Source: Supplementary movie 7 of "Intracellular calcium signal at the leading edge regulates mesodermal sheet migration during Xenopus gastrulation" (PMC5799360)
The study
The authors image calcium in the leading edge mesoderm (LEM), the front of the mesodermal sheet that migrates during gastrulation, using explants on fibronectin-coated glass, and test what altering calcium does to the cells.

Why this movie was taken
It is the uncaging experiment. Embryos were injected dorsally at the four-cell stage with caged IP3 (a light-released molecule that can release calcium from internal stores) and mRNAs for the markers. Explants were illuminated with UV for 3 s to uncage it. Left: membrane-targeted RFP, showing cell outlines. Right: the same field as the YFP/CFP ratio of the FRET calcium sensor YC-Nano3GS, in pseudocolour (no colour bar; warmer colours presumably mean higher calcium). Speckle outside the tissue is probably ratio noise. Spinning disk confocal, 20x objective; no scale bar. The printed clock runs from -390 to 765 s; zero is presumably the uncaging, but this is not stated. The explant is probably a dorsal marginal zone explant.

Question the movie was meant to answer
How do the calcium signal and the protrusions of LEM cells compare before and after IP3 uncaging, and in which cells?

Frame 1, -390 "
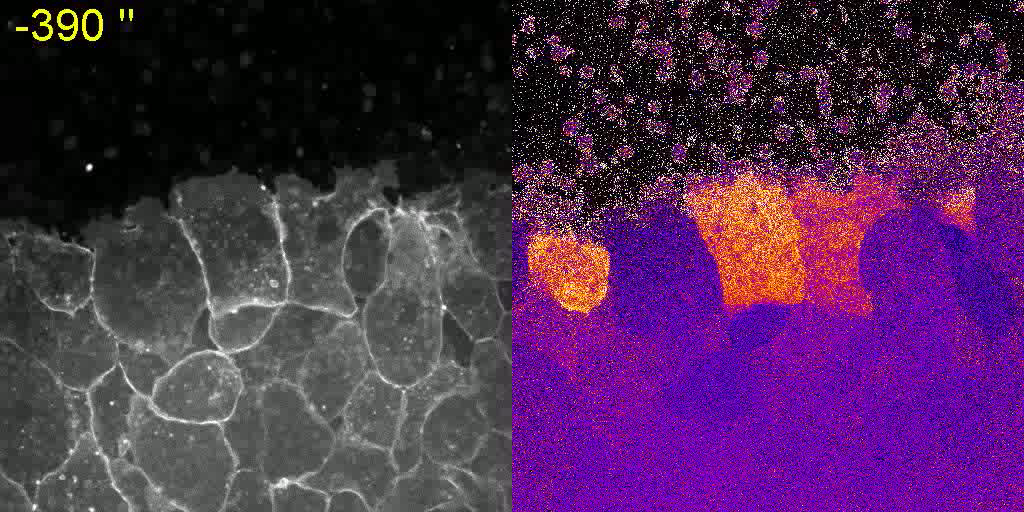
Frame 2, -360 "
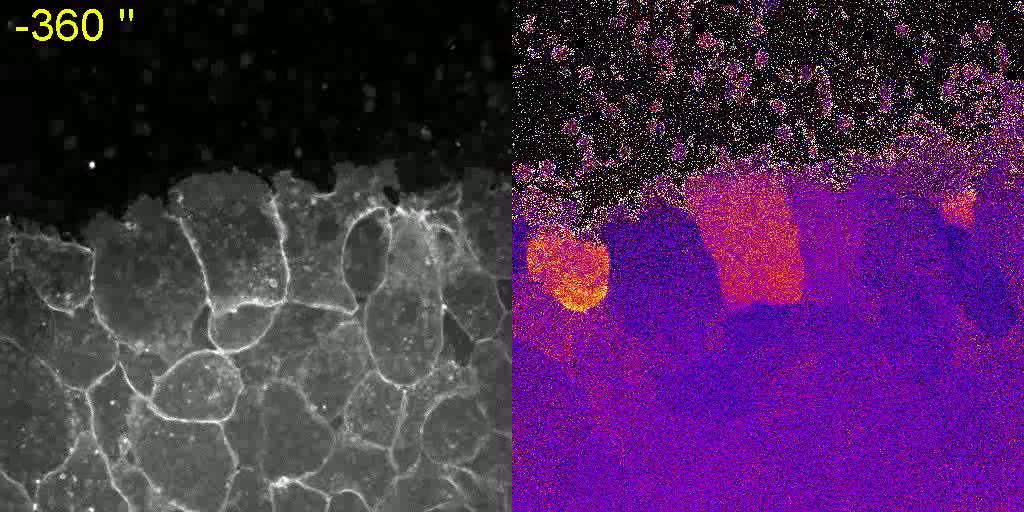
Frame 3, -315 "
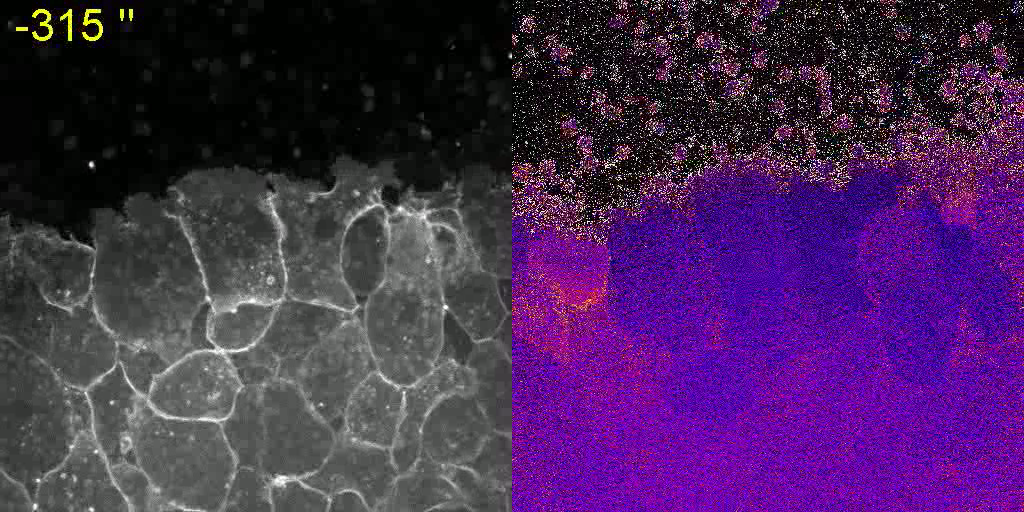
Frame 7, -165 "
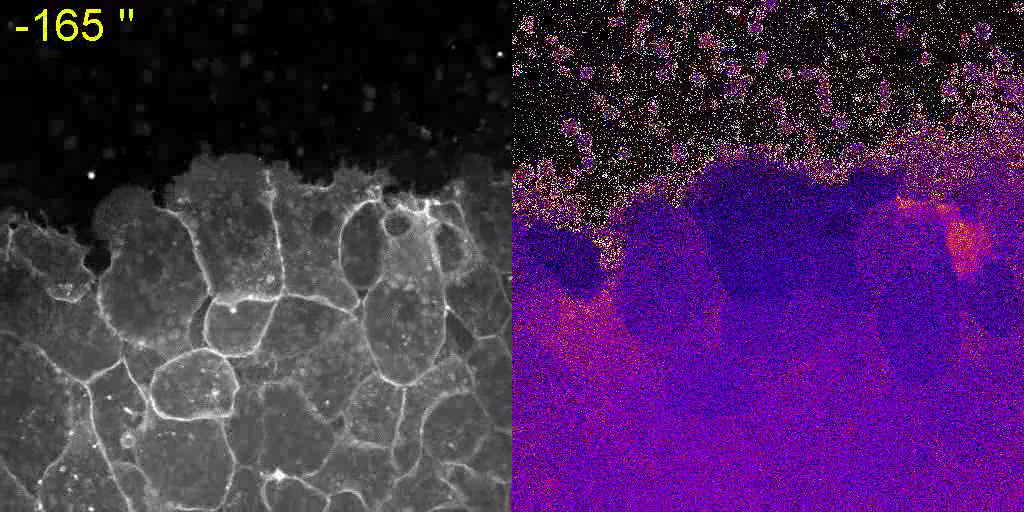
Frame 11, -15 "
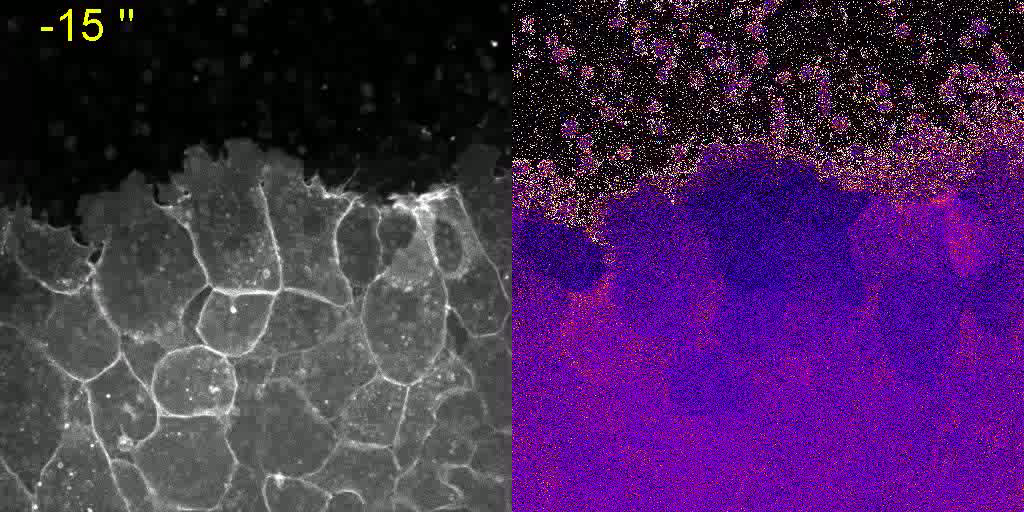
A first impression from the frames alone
A cell's spontaneous calcium activity foreshadows its response to uncaged IP3. Seen: the broad and small cells are high at -390 s, their neighbour is intermediate, and the cell between them is low. After the flash the broad and small cells are again highest and last to clear (still high at 135-165 s). The cell between them responds most weakly of these four and is among the first to drop. The order is similar although the flash reached all four at once. Inference: each cell may have a stable calcium excitability (IP3 receptor number, store load, pump rate), so spontaneous firing would not be purely random. Alternatives are uneven caged-IP3 or sensor load, cell thickness, or chance with four cells.

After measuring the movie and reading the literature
Active front cells also hold uncaged calcium longest
In one frog mesoderm explant, the two front cells that had fired most strongly by themselves also gave the largest rise and slowest recovery of four neighbours when IP3 was released, but counting all 15 measurable cells the link disappears once resting signal or position is allowed for, so it does not show built-in excitability.

The decisive experiments are missing: one explant, no dose tracer, no second independent flash, and no later spontaneous firing. The test that could be run, whether firing predicts the response beyond resting signal and position, came out against the claim.

What is seen is real. Front-row mesoderm cells fire calcium transients by themselves. In 4 of 4 named cells, those more active at the start also respond more when IP3 is uncaged. The small and broad cells had risen about 123 index units, their neighbour 85, the cell between 10. The first two later peaked at 176 and 177, against 158 and 148, and took 176 and 161 s to fall halfway, against 131 and 112 s. The half-decay order held in 60 of 60 shifted and resized ROIs. Three of these cells were flat at rest for over three minutes before the flash, and the membrane channel shows no splice.

The wider count is weaker. The first frame catches events already falling, so "intermediate" is a moment in a decay. The small right-hand cell fired twice yet peaked below the silent cell between; the silent dark cell recovered more slowly than the active neighbour. With these included, firing cells exceed silent front cells in 7 of 8 pairs for peak and 6 of 8 for half-decay, p = 0.13 and 0.27. Over 15 cells, 4 fired and 11 silent, the half-decay count is 40 of 44, p = 0.008, but this sets front against rear cells.

Cells with the lowest resting ratio rise most (rho -0.84), and allowing for it removes the amplitude link (0.04). A graded activity score still correlates with half-decay (0.72), but silent cells' baseline drift alone gives 0.81. Scored as fired or silent, the link is 0.22 after resting ratio and 0.17 after depth, neither significant. Given peak alone it is 0.54, p = 0.047, which speaks for the claim.

Supplementary Figure 3b marks uncaging at about 0, 1, 1.8 and 2.7 minutes, and several weak cells pause between 135 and 165 s, so decay may include repeated doses. The plotted explant is not named, and the pattern is already present at 90 s, so repeats do not create it.

The paper reports frequent first-row transients but never compares spontaneous with evoked activity. The nearest known work, in artery endothelium, describes cells with fixed calcium sensitivity. Position, ratio scale, dose and a small selection suffice; the cause is untested. I put a lasting cell property at about 12%.

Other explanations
Probabilities overlap where marked as contributors.

1. Stable cell excitability or clearance (receptors, store, pumps), about 12%. For: robust half-decay order; S decays last, then B, then N, before and after the flash. Against: R fired twice but peaks below silent L; silent E outlasts N; followers M1 (peak 174) and M7 (170; raised baseline, no clear transient) rise more than N; adjusted fired/silent tests null; no later firing to test stability.

2. Uneven caged-IP3 or UV dose, about 30% as contributor. For: injected into blastomeres, no tracer, only a patch responds. Against: does not itself explain earlier firing. Untested.

3. Repeated flashes shaping the decay, about 60% as contributor. Suppl. Fig. 3b marks uncaging at about 0, 1, 1.8 and 2.7 min, though Methods give a 3-s illumination. Falls slow between 135 and 165 s in weak cells (M3 -0.01, M5 -0.05 per s; outside-patch ROIs +0.03 to +0.11) and mostly resume by 210 s. Against: S and B show no such pause, and the plotted trace may be another explant. At 90 s, before the last two marks, pair counts are still 38/44 and 7/8, so repeats do not create the match.

4. Chance with four chosen cells. Top two matching is 1 in 6; all four in order 1 in 24.

5. Splicing or drift, unlikely. mRFP shifts by at most 2 px across the response, correlation changes smoothly, mean mRFP steady.

6. Leftover calcium from the earlier transient, unlikely. S, B and N are flat from -240 to -15 s. Store refilling was not measurable.

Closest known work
Nearest: PMC4836367 (opened, passages). Intact artery endothelium: cells have fixed, differing agonist sensitivity, wave patterns repeat on consecutive activation, spontaneous cell-wide transients occur, caged IP3 was used. Same: stable cell differences in IP3-linked calcium responses. Differs: tissue and agonist; the passages read do not compare spontaneous with uncaged response per cell. Left as new: only that comparison in migrating frog mesoderm, in four cells of one explant, and unproven.

PMC5199124 (opened, passages): pre-existing cell state explains much of the variability in calcium responses to ATP in cultured cells.

PMC8601605 (opened, passages): fly wing disc initiator cells with high PLC activity fire without agonist; a cause upstream of IP3 that uncaging would bypass.

PMC5702060 (opened, passages): caged IP3 and an endogenous pathway fire the same sites within a cell; subcellular.

PMC4387530 (opened, keyword passages): variability of urothelial transients.

PMC2814847 (abstract only): calcium elevation in Xenopus mesoderm.

PMC5799360 (opened): the source.

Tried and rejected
- Small circular ROI on L sat on its hot centre and hid its weakness; replaced by ellipses and jitter.
- Amplitude correlation over 15 cells (rho 0.66): vanishes given resting index (0.04).
- Duration partial correlation of 0.72, which I first took as surviving: also carried by baseline drift in silent cells (rho 0.81 among them alone); fired/silent version 0.22, p 0.44.
- Correlation without S and B (0.80): same drift problem.
- Residual calcium: baseline flat before the flash.
- Spliced or misordered movie frames: not supported.
- Repeat firing in this movie: no events after the response, so no test.
- Other five movies: no uncaging; movie 3 used only for persistence of hot stretches.

